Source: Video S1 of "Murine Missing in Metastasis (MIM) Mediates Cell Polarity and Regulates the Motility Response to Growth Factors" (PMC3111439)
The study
The authors made mice in which the MIM gene is disrupted by a gene-trap vector, derived embryonic fibroblasts (MEFs) from E13.5 embryos, and compared MIM−/− with wild-type (MIM+/+) cells for shape, actin organisation, movement and uptake. MIM is an inverse BAR-domain protein that binds membranes and actin.

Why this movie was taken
It is the wild-type half of a pair; Video S2 shows MIM−/− cells under the same conditions. Wild-type MEFs grow in a 6-well plate in medium with 10% serum, with no added growth factor or wound. Single panel, greyscale transmitted light (looks like phase contrast; the mode is not stated for the movies), no fluorescent marker. Zeiss Axiovert 200 with temperature and CO2 control. The printed yellow clock runs from 00:00:00 to 00:45:58, about 46 min. The frame interval is uncertain: the caption says 12 frames per minute, the methods say every 10 s. No scale bar is shown.

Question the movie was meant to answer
How do the edges of wild-type fibroblasts behave over about 45 min in serum, for comparison with cells lacking MIM?

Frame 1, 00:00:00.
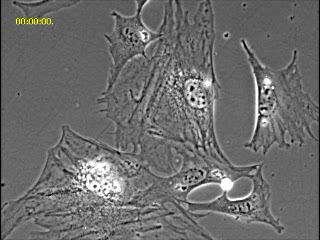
These wild-type embryonic fibroblasts crawl and hold their shape by balancing two actin systems. At free edges, branched actin normally polymerises against the membrane to push out thin lamellipodia, while myosin-contracted bundles anchored at adhesions pull inward. MIM sits where the two meet the membrane: its inverse-BAR domain binds phosphoinositide-rich membrane and favours outward curvature, and it also binds actin. Serum supplies growth factors and lipids that keep Rac and Rho signalling active, so the movie probes how edges behave in steady culture, giving the baseline for cells lacking MIM.

At the start, the cells are well spread, and tension appears to dominate much of their outline. Smooth concave edges arc between pointed corners, as on the large central cell and the isolated cell beside it, which is what contractile bundles slung between adhesions produce. Long parallel streaks in the large lower cell are probably stress fibres. The central cell's flat nucleus, with dark nucleoli, lies among granular organelles. Short spikes and scalloped margins on the central group's free side could be either protrusions or retraction fibres; one frame cannot tell. A small dense ring in the lower cells' thin outer sheet and a dense hook-shaped line in the central group could be folds of the upper membrane, the hook perhaps instead an overlapping edge. Several cells touch or overlap, and two thin cells enclose bare gaps beside a bright, rounded body, perhaps a detached or dying cell.

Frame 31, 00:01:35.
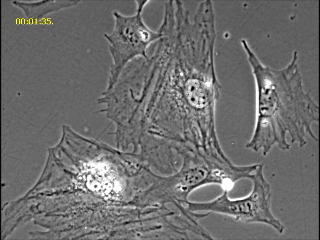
One of the lower cells is reshaping its upper membrane while the cells' main outlines stay fixed over these 95 seconds. A dense ring in its thin outer sheet, about a third of a nuclear length across, breaks open and its walls shift until two dark arcs remain. A small dorsal ruffle would behave like this: in phase contrast of other fibroblasts, such ruffles appear dark where actin is concentrated [PMC4289068]. With no actin marker here, that identity is probable rather than shown.

The concave edges keep their curvature and the corners of the isolated and small upper cells stay within a fraction of a micrometre or so once field drift is allowed for, so contractile pull and anchorage are probably close to balance. The isolated cell does push a little: during roughly the last 45 seconds a small flap spreads beside its outer lower spike, and dense spots at its other spike tips shift. No broad lamellipodium advances.

The spikes on the central group's free side barely change. That makes them more likely anchored extensions or retraction fibres than actively growing filopodia, which usually turn over within minutes. Granules beside the central nucleus and in the large lower cell's perinuclear cluster rearrange, while the nuclei stay put. Motor-driven transport along microtubules is the likely cause, though random jostling of vesicles could contribute.

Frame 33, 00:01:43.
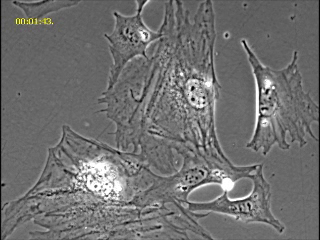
The cells hold their shape over these eight seconds: the concave edges, the pointed anchored corners and the spikes on the central group's free side all keep their positions. This adds little to the case for a force balance, because fibroblast lamellipodia typically advance at around a micrometre or a few per minute, so even an active edge would barely have moved.

Where the central group meets the lower cells, a thin, rounded sheet with a bright rim bulges outward, unlike the concave free edges. It is probably a lamella lying over or under its neighbour, a place where protrusion may be opposing tension, but its rim does not measurably advance yet. Only the granules around the lower cell's nucleus show slight rearrangement, too little to separate directed transport from jostling.

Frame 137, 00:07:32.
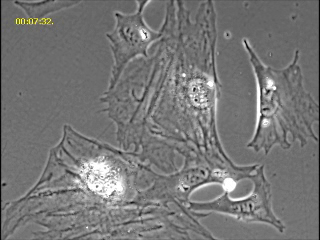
The lower cell takes down the dense ring on its upper surface within the first minute and a half: the arcs merge into a dark patch, which disperses by about 03:10, while the field is still fairly sharp. A dorsal ruffle that collapses without growing would end this way, although no vacuole is seen to form and uptake cannot be inferred.

The cells otherwise hold their anchored outlines for almost six minutes, and this time the stillness is informative. A lamellipodium advancing at about a micrometre per minute should by now have moved a clearly visible fraction of a nuclear width, yet no free edge does so. Slower remodelling does occur. The isolated cell fills its widest lower notch by only a few hundredths of a nuclear length, the flap beside its outer spike is withdrawn and reshaped, and dark spots come and go at the spike tips, as small ruffles would. Protrusion is therefore present but mostly slow or quickly cancelled, while stable adhesions keep the main corners in place.

The central group's larger spikes and its dense hook persist. The rounded lamella's rim stays close to where it was, but a pale strip begins to show between the rim and the textured sheet on one side, so the sheet may be starting to pull back.

Nucleoli and granules fade in several cells together, which fits focus drift, so organelle transport cannot be judged here.

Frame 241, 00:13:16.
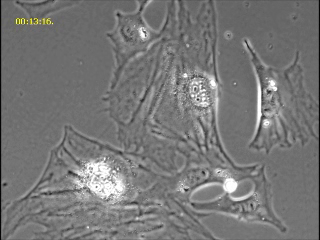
The central group dismantles its dense hook during these six minutes. The hook's curve thins and breaks into a fragment by about 11:36, and is almost gone by 13:16, while the straight dark streak it joined stays distinct, so focus loss alone does not explain it. A dorsal fold that loses its actin, or an overlapping edge that slides or flattens, would both look like this.

The small upper cell gives up an anchor at its lower margin, where it overlaps the central group. Its pointed corner and the curved notch beside it give way to a straighter edge. The corner's adhesion may have released, letting cortical tension straighten the margin, or a thin lamella may have filled the notch; the overlap makes these hard to separate.

The isolated cell narrows the oval pocket enclosed between two of its lower spikes and continues to fill the notch beside it, and the two thin cells shrink the bare gaps between them. At the rounded lamella, the strip between its rim and the central group's textured sheet widens. The central cell's long concave edge and the isolated cell's main corners stay put apart from field drift, so slow filling and withdrawal take place between lasting anchors, without a broad lamellipodium.

Spikes on the central group's free side become shorter or fainter. However, basal streaks soften while perinuclear granules sharpen, suggesting a higher focal plane, so neither spike retraction nor outward granule transport is secure.

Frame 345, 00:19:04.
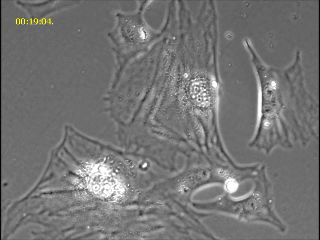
The cells keep their main anchors for nearly six more minutes, but their margins between them change slowly. The isolated cell closes the oval pocket between its lower spikes, and the two thin cells shrink one of their bare gaps a little further. At the rounded lamella, the central group's textured sheet has drawn back from the bright rim and left a smooth strip, so the rim may now belong to the lower neighbour; it also begins to shift toward that neighbour. Retraction of one or both overlapping sheets fits, although defocus hides the exact margins.

The most obvious new object comes from outside. From about 15:50 a particle appears as a set of wide, blurred rings over the large lower cell, travels across it as the rings tighten, and comes into focus beside the perinuclear granules by about 17:30; it stays put for about the last minute. Such a sequence is what a particle settling from the medium onto the cell's upper surface would give. A newly formed macropinosome is much less likely, and internalisation is not shown.

In the isolated cell, two refractile granules beside the nucleus become one. They may have fused, or one may have moved out of focus.

Several spikes on the central group's free side are visible again, so their apparent shortening was probably largely a focus effect. They again look more like anchored extensions or retraction fibres than rapidly cycling filopodia.

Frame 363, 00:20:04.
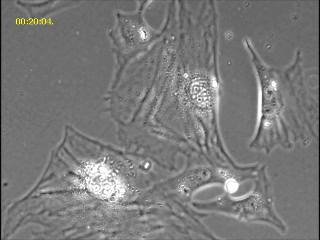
The large lower cell's surface particle is not as firmly fixed as I said. Over this minute it creeps a short distance away from the perinuclear granules while the cell's own edge keeps its place, and its bright part shifts within the dark surround, as if the particle were turning. Particles gripped by a fibroblast's upper cortex are usually carried toward the nucleus by rearward actin flow. Slow outward movement therefore fits loose attachment, probably with some rolling, better than firm coupling to that flow. Outward transport inside the cell is possible but less likely. Blurred particles now appearing around the isolated cell show that such debris is in the medium, supporting an outside origin.

The concave margins, the main anchored corners, the rounded lamella's rim and the central group's spikes show no clear net advance or retraction. One more minute adds little to the case for balanced tension and adhesion.

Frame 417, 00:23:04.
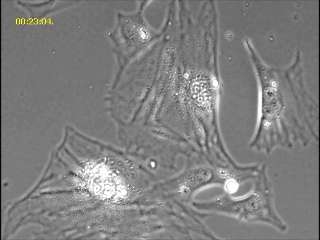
The large lower cell still does not grip the particle on its upper surface firmly. The particle stays nearly still for about the first minute, then creeps further from the perinuclear granules over the next two, by about a fifth of a nuclear length, reaching the margin where this cell overlaps the central group. Its bright core also changes angle, as an irregular particle would when turning. The motion remains opposite to the rearward flow that carries firmly coupled beads in fibroblast lamellipodia [PMC5299216], so loose attachment with rolling is still the better reading. Outward transport inside the cell is not excluded, and the pause before movement does not separate the two. Uptake is still not shown.

The small upper cell begins to part from the central group. Two bright patches along their contact lengthen and join into one continuous strip, as would happen if a narrow gap opened along the border, though the blurred focus leaves open a thinning of one overlapping sheet. The rounded lamella's rim also edges slowly toward the lower neighbour, so retraction there continues. The long concave arcs and main anchored corners hold their places.

Three short spikes on the central group's free side remain at the same spacing, again favouring anchored extensions or retraction fibres. Nuclear detail in the isolated cell becomes clearer, probably through focus, so I cannot read its granule changes as organelle movement.

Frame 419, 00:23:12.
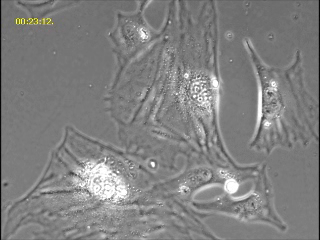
The cells do not visibly change their edges in these eight seconds: the concave arcs, anchored corners, rounded lamella's rim and short spikes all hold position. At usual fibroblast speeds even an active lamellipodium would hardly have moved, so this adds little to the case for balanced adhesion and tension.

The particle over the large lower cell also stays put, with its core changing shape only slightly, while a small speck in the cell-free gap beside the isolated cell shifts a little, as loose debris in medium would. The contrast suggests that the cell surface restrains its particle, at least between its slow creeping steps, so "loose attachment" should not be read as free drifting. A pause this short cannot separate surface attachment from being inside the cell. Granules beside the lower cell's bright perinuclear cluster change only subtly, too little to tell motor-driven transport from jostling.

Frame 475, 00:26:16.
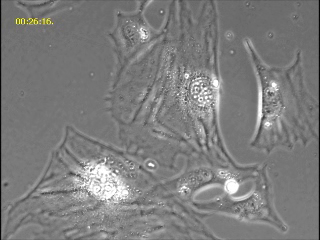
The large lower cell continues to restrain its particle, but the outward creep does not continue. The particle's elongated core keeps a steep angle for about the first minute, swings nearly sideways over the next half-minute, then mostly holds that new angle. Its position shifts only slightly back toward the perinuclear granules, too little to claim transport by rearward cortical flow. Turning almost on the spot fits an irregular particle pivoting on a few surface contacts, perhaps pushed by the cortex or by medium. A vesicle turning inside the cell is not excluded, and uptake is still not shown.

The cells' concave arcs, anchored corners and rounded lamella's rim hold for three more minutes, and the central group's spikes keep their spacing. Adhesion and tension therefore probably still leave little net protrusion. The central cell's nucleus and nucleoli sharpen while the lower cell's perinuclear glare lessens, most likely through focus, so neither shows an internal change.

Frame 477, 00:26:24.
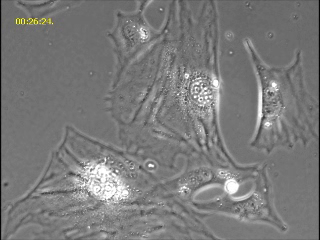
The cells hold their concave arcs, anchored corners, spikes and rounded lamella's rim over these eight seconds. This is too short for even an active fibroblast lamellipodium to advance visibly, so it neither supports nor weakens the case for balanced adhesion and tension.

The particle over the large lower cell stays at the overlap margin and keeps its nearly sideways angle. Its core now looks two-lobed, which fits an irregular particle or two small ones stuck together, wobbling on its contacts, though a slight focus change could do the same. Small specks over the cell-free areas shift by a short distance, as loose debris jostled by medium would. The particle's own displacement is similarly tiny, so this interval alone cannot show that the cell is restraining it. The lower cell's perinuclear granules keep their arrangement, with no resolvable transport.

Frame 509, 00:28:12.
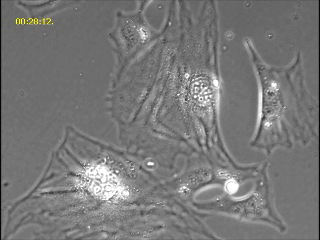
The cells keep their anchored outlines for nearly two more minutes: the concave arcs, pointed corners and spikes on the central group's free side all stay put, which is still compatible with adhesions holding against tension with little net protrusion.

The particle at the large lower cell's overlap margin wobbles without turning steadily. Its two-lobed core tilts, looks rounder, then returns to lying nearly sideways, while the particle shifts only slightly toward the central group. This reversible rocking fits a small clump pivoting on a few contacts on the cell surface, and makes a steady, motor-driven rotation less likely. Neither inward carriage by cortical flow nor uptake is shown.

The rounded lamella's rim gains a small bright spot on its lower stretch in roughly the last half-minute. It could be a local membrane fold, the start of a ruffle, or a speck passing over it; since the rim itself does not advance, I would not call it protrusion.

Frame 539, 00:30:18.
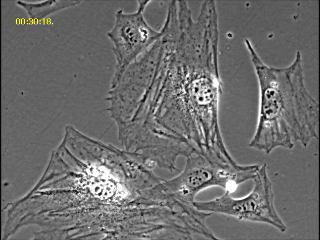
A refocus within the first 12 seconds now shows the cells' anchoring structures much more clearly. Straight stress fibres run through the central and lower cells, and tapered spikes with shallow concave arcs between them line the central group's free side. The spikes then keep their spacing for nearly two minutes, as anchored points or retraction fibres under tension would. The sudden gains in nucleolar and fibre contrast come from focus, not cell remodelling.

The sharp view also allows a fair comparison with the sharp first frames, and some changes survive it. The isolated cell's oval pocket has filled in, the central group's dense hook is absent, and the left-hand of the two enclosed gaps is about a third smaller than at the start, so neighbouring cells have spread over bare substrate there. Between the small upper cell and the central group there is now a row of narrow bare windows, crossed by fine strands that could be retraction fibres or remaining cell contacts.

The rounded lamella no longer fills its rim. The space inside looks as featureless as bare substrate, while the central group's own margin is ragged and pointed, so the rim is now probably a neighbour's concave edge around a small gap. The bright spot on it is no longer evident, so a ruffle is unsupported.

The particle beside this gap keeps changing brightness and apparent tilt with little displacement, still fitting loose attachment. Uptake is not shown.

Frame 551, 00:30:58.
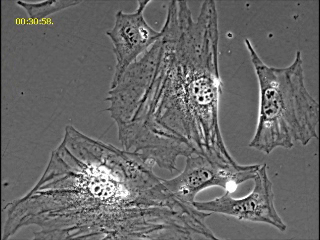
The large lower cell rearranges its interior a little while its anchored edge stays put. At the outer side of its perinuclear cluster, short dark rods break up into dots over these 40 seconds. Rods of this size and contrast could be mitochondria or small vesicles in a row, and motor transport or tilting out of the focal plane could both make them look shorter. The lower cell's nucleoli become crisper over the first 20 seconds, so a small focus shift is contributing and organelle movement is not secure.

The particle at the overlap margin dims from a bright two-lobed body to a faint granular one, mostly in the last 20 seconds, without moving away. Much of the dimming comes after the nucleoli have sharpened, so tilting or settling on its contacts is plausible, though focus is not excluded. Fading alone does not show uptake.

The cells' spikes, concave arcs and stress fibres keep their positions, but 40 seconds is too short to test slow protrusion.

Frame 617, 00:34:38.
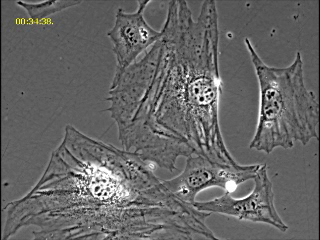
The cells continue to part and ruffle locally, although the main corners stay anchored. The narrow windows between the small upper cell and the central group merge into a slit as most of the strands crossing it disappear, and the slit widens from about a tenth to nearly a fifth of a nuclear length. Tension pulling on the last contacts between two retracting margins would produce this; loss of cell-cell adhesion and release from the substrate cannot be separated here.

The isolated cell flickers along its lower margin: dark ridges appear at its spike tips or along the arcs between them and fade within tens of seconds, for instance near 32:00 and 33:45. Such ridges are probably small peripheral ruffles, folds of membrane raised by actin, which do not carry the edge forward. From about 33:15 a dark knob also grows at its outer margin.

The large lower cell still holds its particle at the overlap margin without taking it up in any visible way. The particle becomes a compact bright body within about 70 seconds, lengthens, fades again by about 33:20, then returns as a bright, tilted two-lobed body. Nearby nucleoli and spikes keep similar contrast throughout, so focus drift alone is unlikely. An irregular clump rocking on a few surface contacts explains these repeated changes better than progressive engulfment.

The central group's spikes keep their spacing and length, its stress fibres keep their layout, and the broad concave edges hold.

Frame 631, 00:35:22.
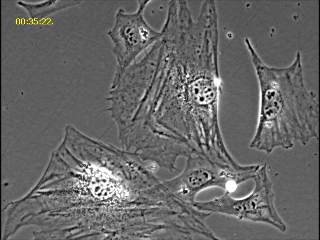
The large lower cell keeps its particle at the overlap margin, where it rocks without travelling. The particle's two-lobed core flattens within about 12 seconds, tilts steeply again by 35:02, then lies nearly sideways and dims by 35:18. Its surrounding halo persists, and nearby nucleoli and granules keep their contrast. This back-and-forth tilting again fits an irregular clump pivoting on a few surface contacts better than progressive engulfment, and uptake is still not shown.

The knob at the isolated cell's outer margin now looks rounder, with a pale centre, and stays joined to the edge. A small membrane fold or bleb fits this, though stuck debris that has turned is not excluded; the edge beside it does not advance. The same cell raises another dark ridge along one lower spike from about 35:00, again probably a small ruffle.

The cells' spikes, stress fibres and concave arcs hold their places, but 44 seconds is too short to test slow protrusion. Dark specks newly visible in the bare gap beside the small upper cell are probably drifting debris.

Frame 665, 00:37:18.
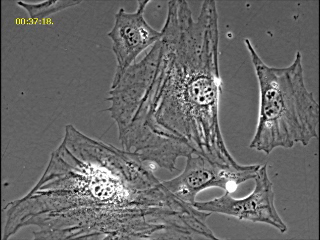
The large lower cell keeps its particle at the overlap margin, still without visible uptake. The particle brightens from its dim state within about 20 seconds, flattens by 36:22, then tilts and looks briefly ring-like before returning to a bright, tilted body, all with little displacement. Over the same two minutes, specks in the bare gap beside the small upper cell shift or vanish, and a clump above the isolated cell moves and turns. The cell surface therefore probably does restrain its particle while letting it pivot, although a particle inside the cell is not ruled out.

The isolated cell takes back the knob on its outer margin. It elongates, shrinks on the spot and leaves only a small point in the edge, which makes a retracting membrane fold more likely than debris floating away. Along the lower margin, dark ridges rise beside one spike near 36:20 and line the notch between two others by the end, so small ruffles keep forming and collapsing there with no lasting advance.

The cells' main spikes, stress fibres and broad concave arcs keep their arrangement, and the slit beside the small upper cell changes little, so adhesion still appears to hold against tension.

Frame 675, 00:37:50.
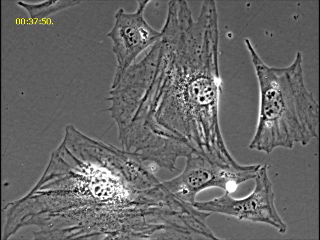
The large lower cell still holds its particle at the overlap margin while it flickers within seconds. The tilted core dims by 37:30, becomes bright and compact by 37:42, and fades to a faint body with a dark centre by 37:50, with hardly any displacement. Neighbouring nucleoli and granules keep their contrast, so the particle itself is probably tilting or bobbing. An unattached clump above the isolated cell also separates into two specks or turns to show two lobes. Thermal jostling could therefore drive the rocking, without force from the cortex. A particle jiggling within a fluid-filled vacuole would look similar, because a pale, rounded surround persists around the core, so the movie still cannot decide between surface attachment and an internal location.

The isolated cell's lower margin keeps changing on the same scale of seconds: the dark ridge along one arc fades while the dense spot on the neighbouring spike tip darkens, probably one small ruffle collapsing as another rises. The other spikes, stress fibres and concave arcs do not visibly change, but 32 seconds is too short to test slow protrusion.

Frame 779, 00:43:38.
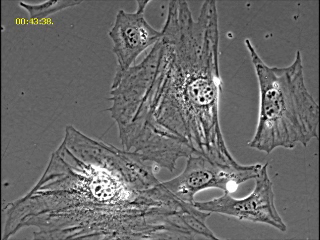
The cells keep their anchored shape for nearly six more minutes, long enough for even a slow lamellipodium to have shown some net advance. The central group's spikes keep their spacing, its stress fibres keep their layout, and nuclei shift by only a few hundredths of a nuclear length within these outlines. Adhesions probably still balance myosin tension.

Standing still does not mean inactive. The isolated cell repeatedly raises short dark ridges at its lower spikes, the strongest around 40:40 to 41:20 and again in the last minute, and each flattens within about a minute while the edge returns to its earlier line. Small ruffles that fail to gain a foothold would behave this way. Corners of the small upper cell flicker similarly. The slit between the small upper cell and the central group becomes a clean spindle-shaped opening, only slightly wider than before, so that separation is slowing.

The large lower cell's particle resumes a slight outward creep: relative to that cell's stationary nucleus, it shifts by less than its own halo width toward the bare gap. Its core darkens by 38:50, brightens by 39:42, looks two-lobed at 42:38, then dims again. Rocking on loose contacts still explains this, but a mobile vacuole could do the same, and uptake is not shown. The creep shows that the restraint is not a fixed anchor.

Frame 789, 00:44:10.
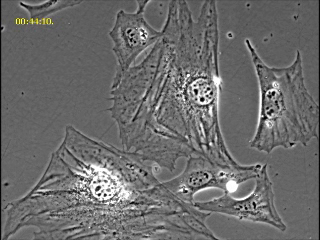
The isolated cell raises a small ruffle at one lower spike during these 32 seconds. The dark ridge there becomes denser and changes shape every few seconds, and a bright-rimmed flap leans a short way into the neighbouring notch. This is the same place where ridges have already risen and collapsed, so an actin-driven membrane fold is more likely than debris, although no marker confirms actin.

The other outlines show no clear advance. The central group's spikes, the stress fibres and the concave arcs keep their arrangement, but the interval is too short to add to the case for balanced tension and adhesion.

A tiny bright granule in the large lower cell's upper margin, near the overlap, appears to slip a small fraction of a nuclear width along the edge, mostly in the first 20 seconds, then pauses. The neighbouring nucleus and fibres do not move with it. A vesicle carried along a microtubule could travel in such a short run and stop, but loose debris sliding along the margin would look the same.

The lower cell's larger particle keeps its place and halo while its dark core lengthens by 43:58 and then becomes more angular. That again fits pivoting on loose contacts or jostling inside a vacuole, without visible uptake.

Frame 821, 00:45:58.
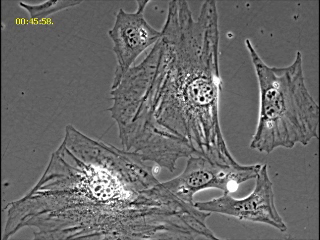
The cells finish the movie with their main anchors in place: the long concave arcs, stress fibres and main spikes on the central group's free side keep their layout. The isolated cell's small ruffle collapses. A thin dark spike juts from it across the notch at about 45:00 to 45:20 and is gone by the end, with the margin back on its earlier line, so a brief filopodium-like extension or a retraction fibre fits better than detached debris.

Over the full 46 minutes in serum, these wild-type edges were therefore not inert: they ruffled briefly and filled notches slowly, while adhesion and contractile tension probably left little net migration. This pattern alone cannot be credited to MIM without the mutant cells.

The tiny bright granule at the large lower cell's upper margin shifts back and forth and is faint by the end. That weakens my earlier suggestion of a microtubule-driven run and favours jostled debris or an untethered vesicle.

The lower cell's larger particle stays dim with a dark core for about a minute, then brightens into a two-lobed body, mostly in the last 40 seconds, without travelling. Renewed tilting or bobbing fits; uptake remains unshown.

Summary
The fibroblasts keep their nuclei, long edges and main corners almost in place for 46 minutes, and no broad lamellipodium advances, but their surfaces and smaller margins are active. At the start a lower cell carries a dense ring, probably a small dorsal ruffle, which reshapes and disperses by about 03:10; a dense hook in the central group breaks up between about 08:00 and 13:16. The isolated cell raises brief dark ridges, probably peripheral ruffles, along its lower margin: about twenty at three sites in the sharp last 17 minutes, without a fixed rhythm. More slowly, it fills a lower notch and closes an oval pocket by about 19:04, the small upper cell's outer arc advances by about a fifth of a nuclear length over the whole movie, and two thin cells shrink an enclosed gap by about a third. Other margins withdraw: the central group's lower sheet and its neighbour part to leave a bare gap, mainly between 07:32 and 28:12, and a slit opens between the small upper cell and the central group from about 20:04 and widens until about 37:00. A particle settles from the medium from about 15:50 and then rocks and creeps on or in the large lower cell, without visible uptake.

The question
Mostly answered for this field. Wild-type edges in serum hold concave arcs between lasting anchors, fill notches slowly, separate at some contacts, and make small ruffles that collapse within about a minute without net advance. Focus loss from a few minutes in until 28:12 hides fine ruffles and blurs timing, but the sharp frames at 00:00, 28:36 and 45:58 confirm the slow changes. With few cells, no scale bar and no actin or adhesion marker, absolute speeds and force balance are not measured. The companion MIM−/− movie shows wider lobes that change shape more and a larger dark ring at the start. The difference therefore looks like one of size and vigour rather than presence or absence of ruffles; one field of each genotype cannot establish MIM's part.

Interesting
1. A wild-type cell appears to make and lose a small dorsal ruffle in serum alone (00:00 to about 03:10). Dark rings fit dorsal ruffles seen by phase contrast in other fibroblasts [PMC4289068]; a fold unrelated to actin is the alternative. I am fairly confident of the change, less of its identity. Image Lifeact and a membrane-impermeant fluid dye in both genotypes, and count rings and uptake per cell.

2. The isolated cell ruffles repeatedly at fixed spikes, yet its edge hardly moves. New protrusions may fail to form adhesions, or myosin may pull them back. I am confident of the repeated ridges, not of the cause. Image Lifeact with paxillin, and add Arp2/3 or myosin inhibitors.

3. Some neighbours close a shared gap while others open one: the enclosed gap shrinks as the slit at the upper border tears free of its strands. Contact-induced retraction, uneven tension or adhesion loss could decide which. I am confident of both shape changes, not of the cause. Image membrane-labelled neighbours in two colours with a cadherin marker and traction measurements.

